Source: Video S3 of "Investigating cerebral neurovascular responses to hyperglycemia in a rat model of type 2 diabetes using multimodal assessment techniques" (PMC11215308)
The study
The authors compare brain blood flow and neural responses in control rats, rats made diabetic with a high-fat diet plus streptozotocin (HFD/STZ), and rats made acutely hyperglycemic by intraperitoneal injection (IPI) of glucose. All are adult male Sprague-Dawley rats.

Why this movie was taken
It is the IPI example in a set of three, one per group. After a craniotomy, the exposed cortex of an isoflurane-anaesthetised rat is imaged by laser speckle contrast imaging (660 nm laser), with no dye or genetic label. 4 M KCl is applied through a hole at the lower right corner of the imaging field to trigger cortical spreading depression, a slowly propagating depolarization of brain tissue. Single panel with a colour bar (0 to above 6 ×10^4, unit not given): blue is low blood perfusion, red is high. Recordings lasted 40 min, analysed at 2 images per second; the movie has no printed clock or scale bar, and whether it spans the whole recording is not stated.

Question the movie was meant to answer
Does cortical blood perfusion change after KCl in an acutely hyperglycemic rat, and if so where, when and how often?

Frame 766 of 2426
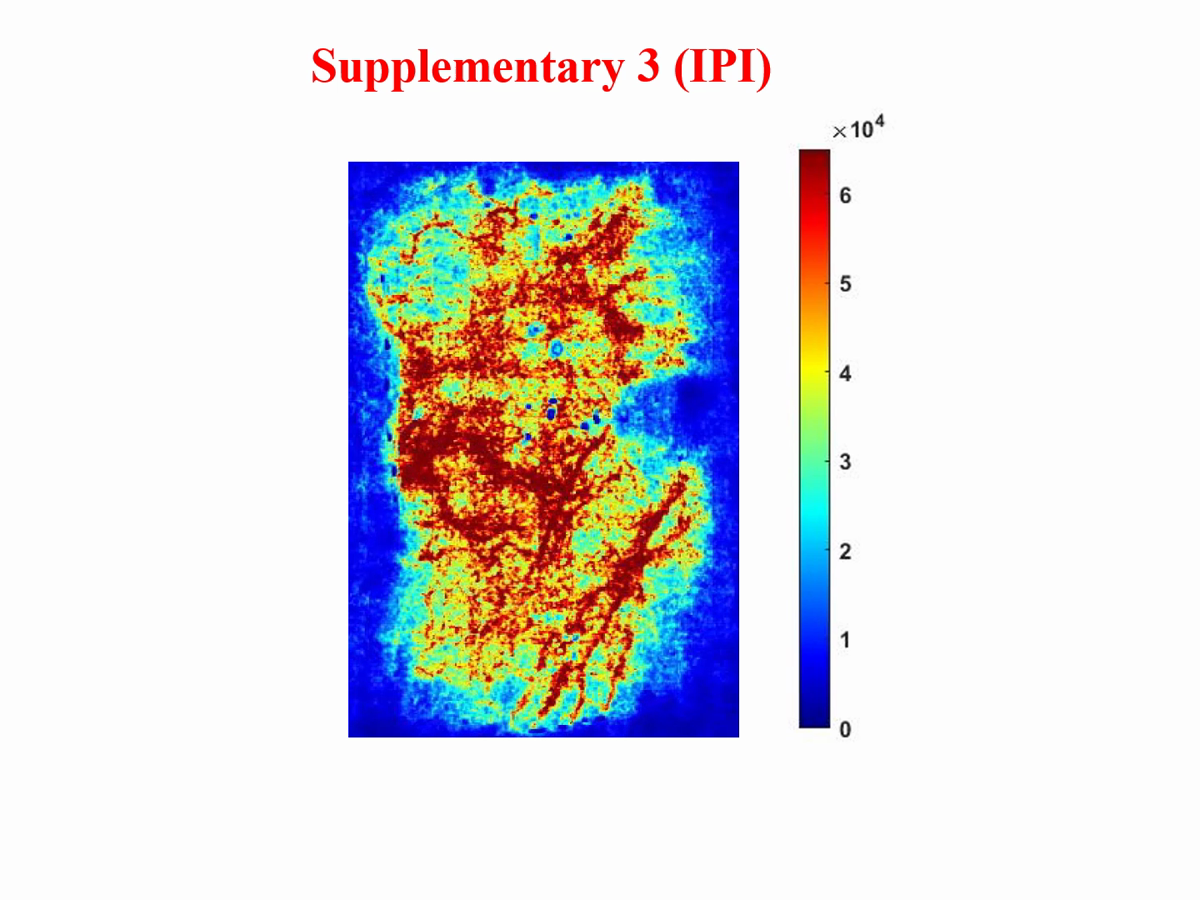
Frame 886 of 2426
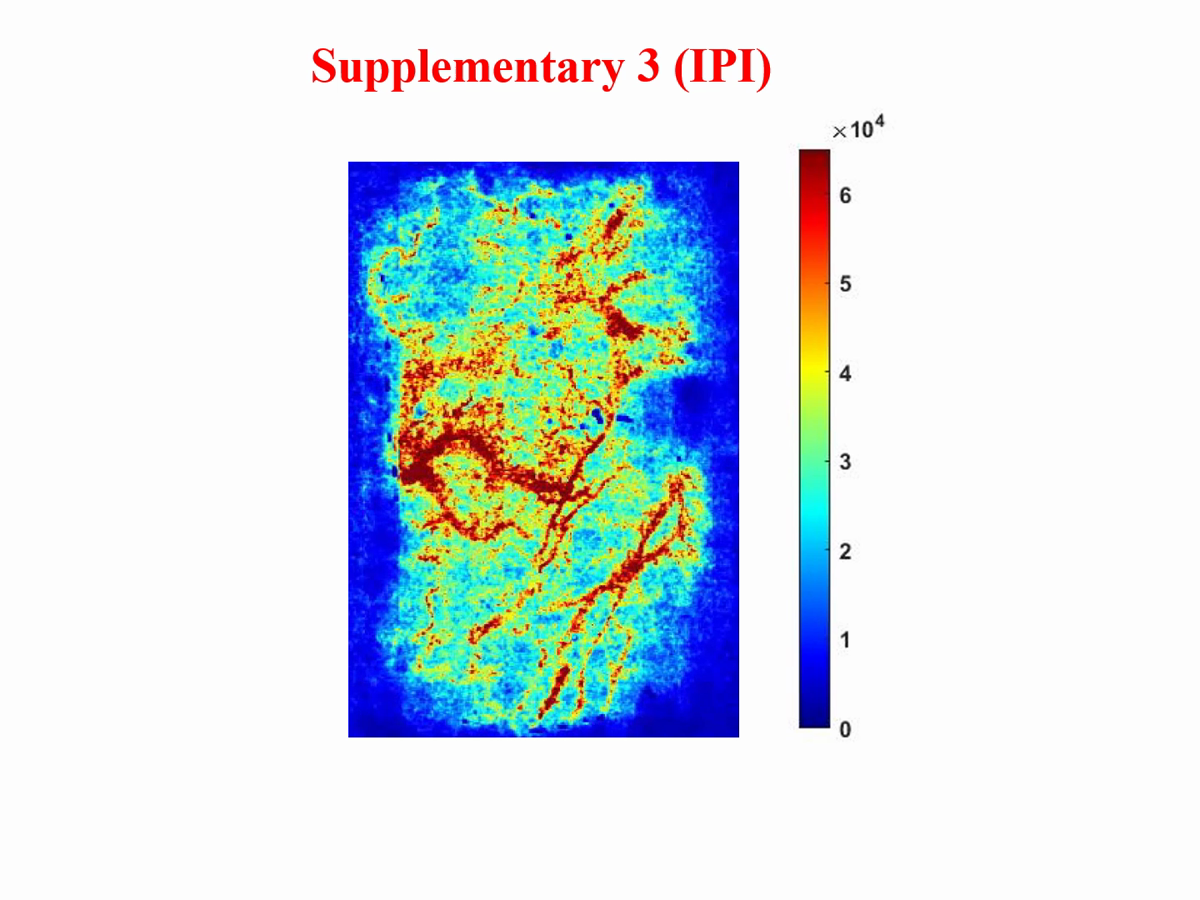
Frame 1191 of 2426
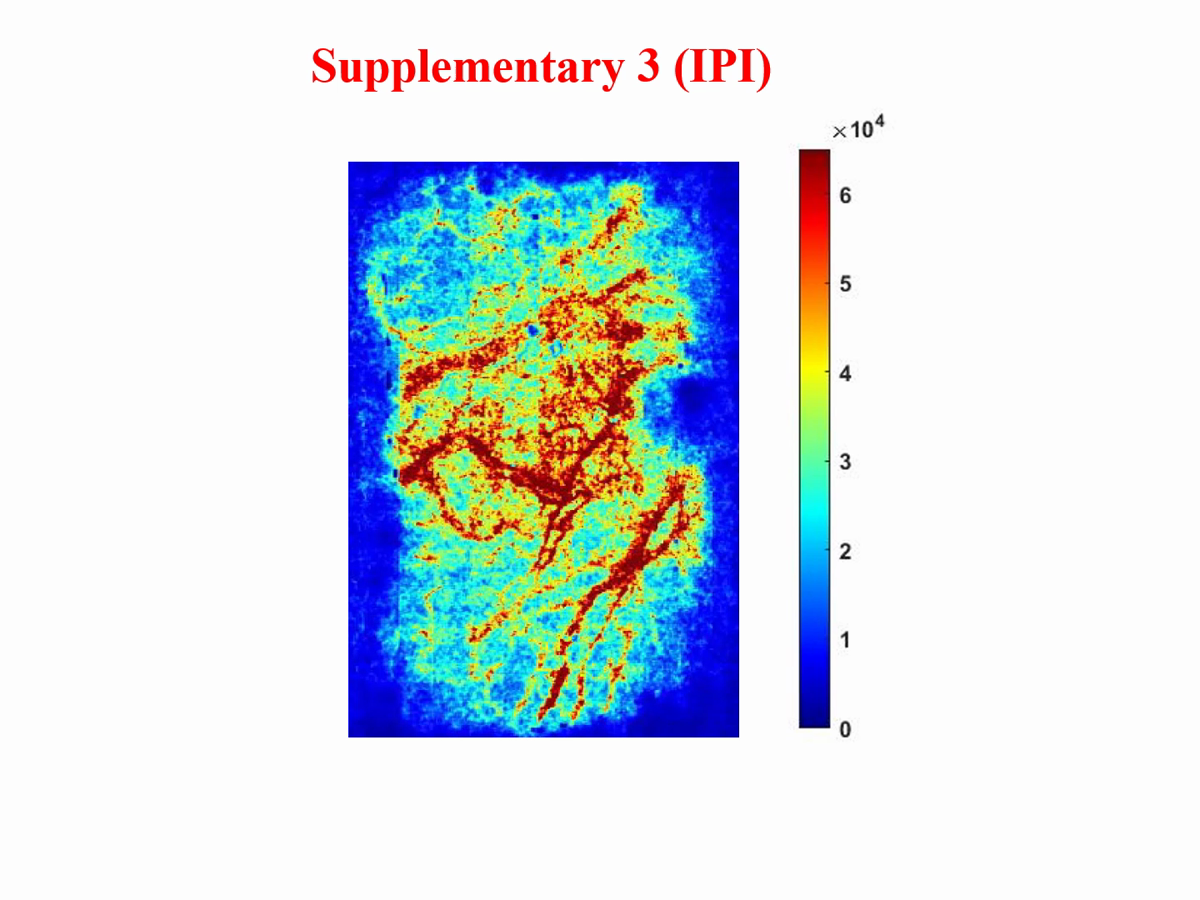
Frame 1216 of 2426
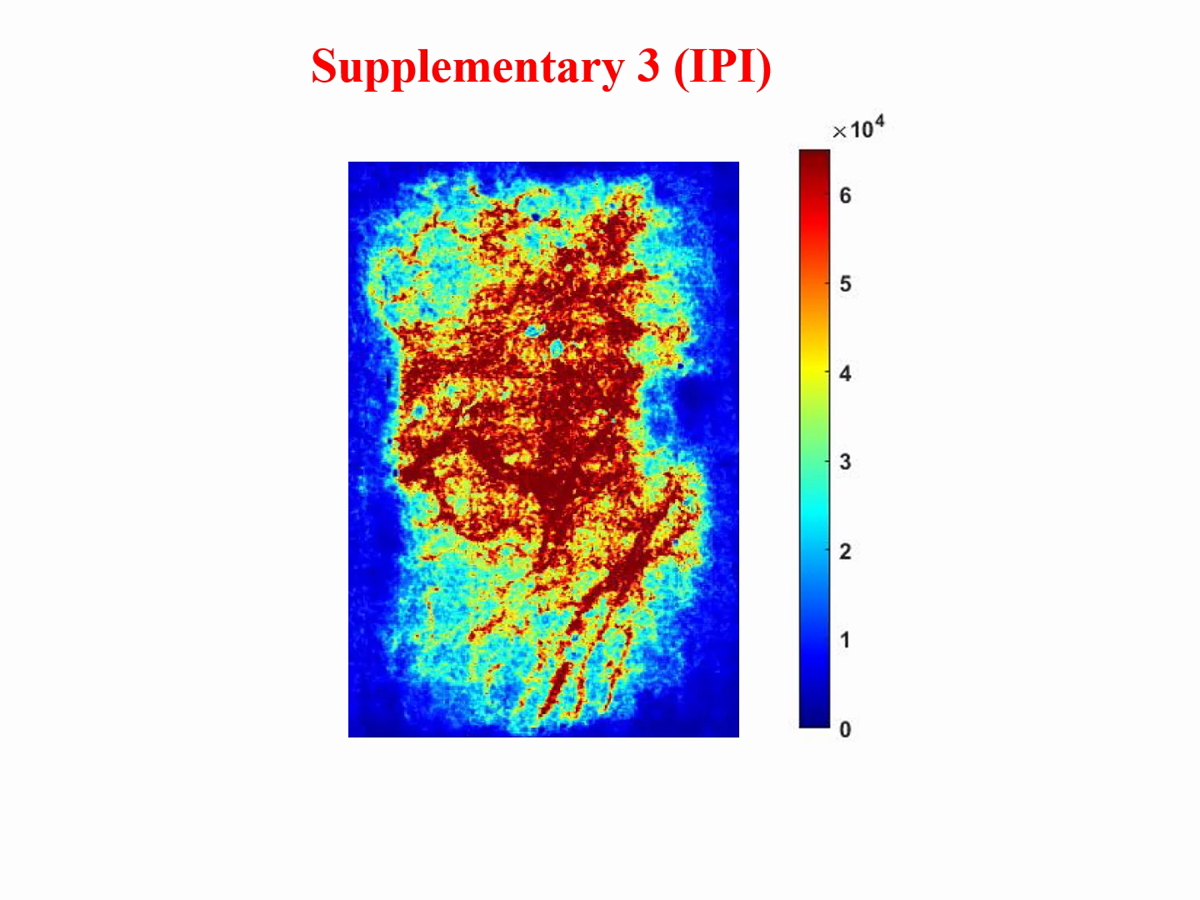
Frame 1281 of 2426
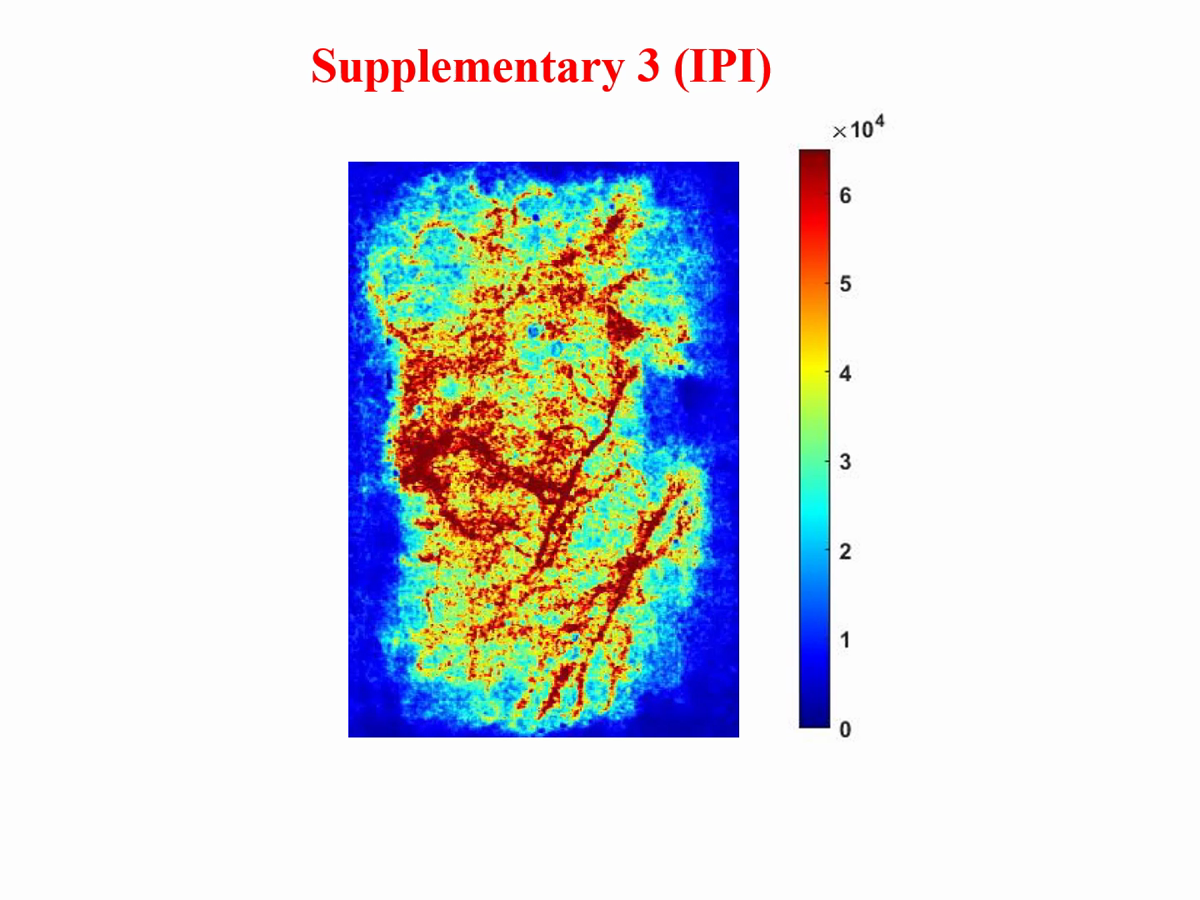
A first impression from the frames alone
A far-side vessel band, almost invisible at rest, lights up before the tissue lying between it and the KCl. Between frames 1107 and 1176, and again between 1729 and 1798, the KCl-side vessel widens and the oblique band brightens while most parenchyma between them is still near its starting flow. The tissue surge appears only in 1191 and 1831. The notes place the same order at the start of waves one and two. In other studies spreading depolarization moves through contiguous tissue at millimetres per minute, so a distant vessel that responds before intermediate cortex suggests a faster vascular signal, such as endothelium-conducted or upstream dilation. The band fades back into the tissue after each wave, unlike the vessels that are always bright, so it may be a feeding artery while many of those are veins. It could also mean that the depolarization entered unseen from outside the exposed area. The vessel's repeated lead over tissue across four waves is stronger evidence than one event.

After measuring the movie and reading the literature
Brain surface vessel responds before its surrounding tissue
In one acutely hyperglycemic rat, in all four KCl-triggered waves of raised brain blood flow, a large surface vessel millimetres from the first responding tissue brightened 20-45 s before the tissue on either side of it; the cause was not tested.

This is one animal and one vessel, with no electrode beside it, so cause is not tested. What is seen is solid: in 4 of 4 waves after KCl, a slanting band that is almost invisible at rest brightens 20-45 frames (about as many seconds) before tissue on either side of it. A cruder measure gives 15-30.

The tissue's own response begins at the lower right and spreads at roughly 4-6 mm/min; the band is 34-38 frames ahead of what that front predicts. Random lines almost never match its contrast. The band is a real vessel: a dark line in the same place is visible in the authors' photograph, Fig. 5E (matched by eye).

The first reader went too far in one respect. Tissue nearest the source starts at almost the same time as the band, and 5 frames earlier in three of four waves. The band therefore leads its own and intermediate tissue, not the whole event. The vessel on the KCl side shows a smaller lead in three of four waves.

A contiguous tissue wave reaching the band is ruled out as the trigger of its first brightening, as far as flow can show. A hidden depolarization along the band is unlikely because both flanks respond late. Between dilation conducted along an artery and an immediate redistribution of blood I cannot decide. The band is dark in red light, which suits a vein; no travel direction or speed could be measured; and another vessel dips at nearly the same time in 4 of 4 waves. That dip starts after the band in two waves and before it in two. It spreads faintly into branches at the upper left, so I withdraw my earlier claim of a connected Y that shares its flow.

The other two movies show no comparable band, but saturation makes them poor controls; a halo test gave only small mixed leads, and two diabetic-rat vessels lagged. Nothing here links the effect to hyperglycemia.

Passages of the paper that I read and Figures 1, 2, 5 and 6 do not report or plot this order. The nearest paper I opened, PMC6856663, describes prompt pial dilation in rats and discusses conducted dilation. The 2007 Brennan paper, known to me only through citation and memory, is closer. This is a well-repeated single-animal case of a known kind. Full-rate raw speckle, vessel identity and a DC electrode would settle the cause.

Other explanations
(a) Passive redistribution or drainage: for, another vessel loses signal within about 15 frames of the band's rise in 4/4 waves (band first contrast 81, 651, 1136, 1766; drop 96, 646, 1131, 1776), and distant tissue dips by 0.1-0.3 before waves 2-4. Against: order is inconsistent, band first in waves 1 and 4, dip first in waves 2 and 3. Probability 0.45. (b) Unseen depolarization along the band: not excluded electrically; against, both flanks are late and the tissue front starts elsewhere in 4/4. 0.05. (c) Threshold crossing of a brighter vessel: against, half-rise gives the same order. 0.03. (d) Display, tile or compression artefact: against, 4/4 repeats and raw photograph. 0.02. These overlap with conduction.

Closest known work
Nearest opened: PMC6856663, rat laser speckle plus pial arteriole imaging. Same: pial arterioles dilate promptly with spreading depolarization; conducted upstream dilation is discussed. Differs: no ahead-of-front order in passages read. PMC9714680 (opened): KCl waves in SD rats, frames 15 s apart, penetrating vessels; no such order in passages read. PMC3610342 (opened) cites Osada 2006, 'Spindle-shaped constriction and propagated dilation of arterioles'. Closest of all but NOT opened: Brennan 2007, 'Distinct vascular conduction with cortical spreading depression', cited in both papers above; from memory it reports arteriolar dilation faster than the tissue wave in mice and rats. PMC7393358 (no match) and PMC3743836 opened; reviews PMC5500293 and PMC5500297 unavailable. Left as new: only this example in flow maps of one hyperglycemic rat, its repeat over four waves, and the paired dip.

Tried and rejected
Colour inversion with a distance cut-off dropped dark red and was redone. Empty ROI rows in a check came from an indexing error; its 'band NE' row is the whole band; redone in a check. Conduction speed could not be obtained. The claim that a connected Y-shaped vessel re-partitions its flow was withdrawn after the dip map, as was 'exactly' for the timing of the dip. Halo test for saturated vessels was weak.

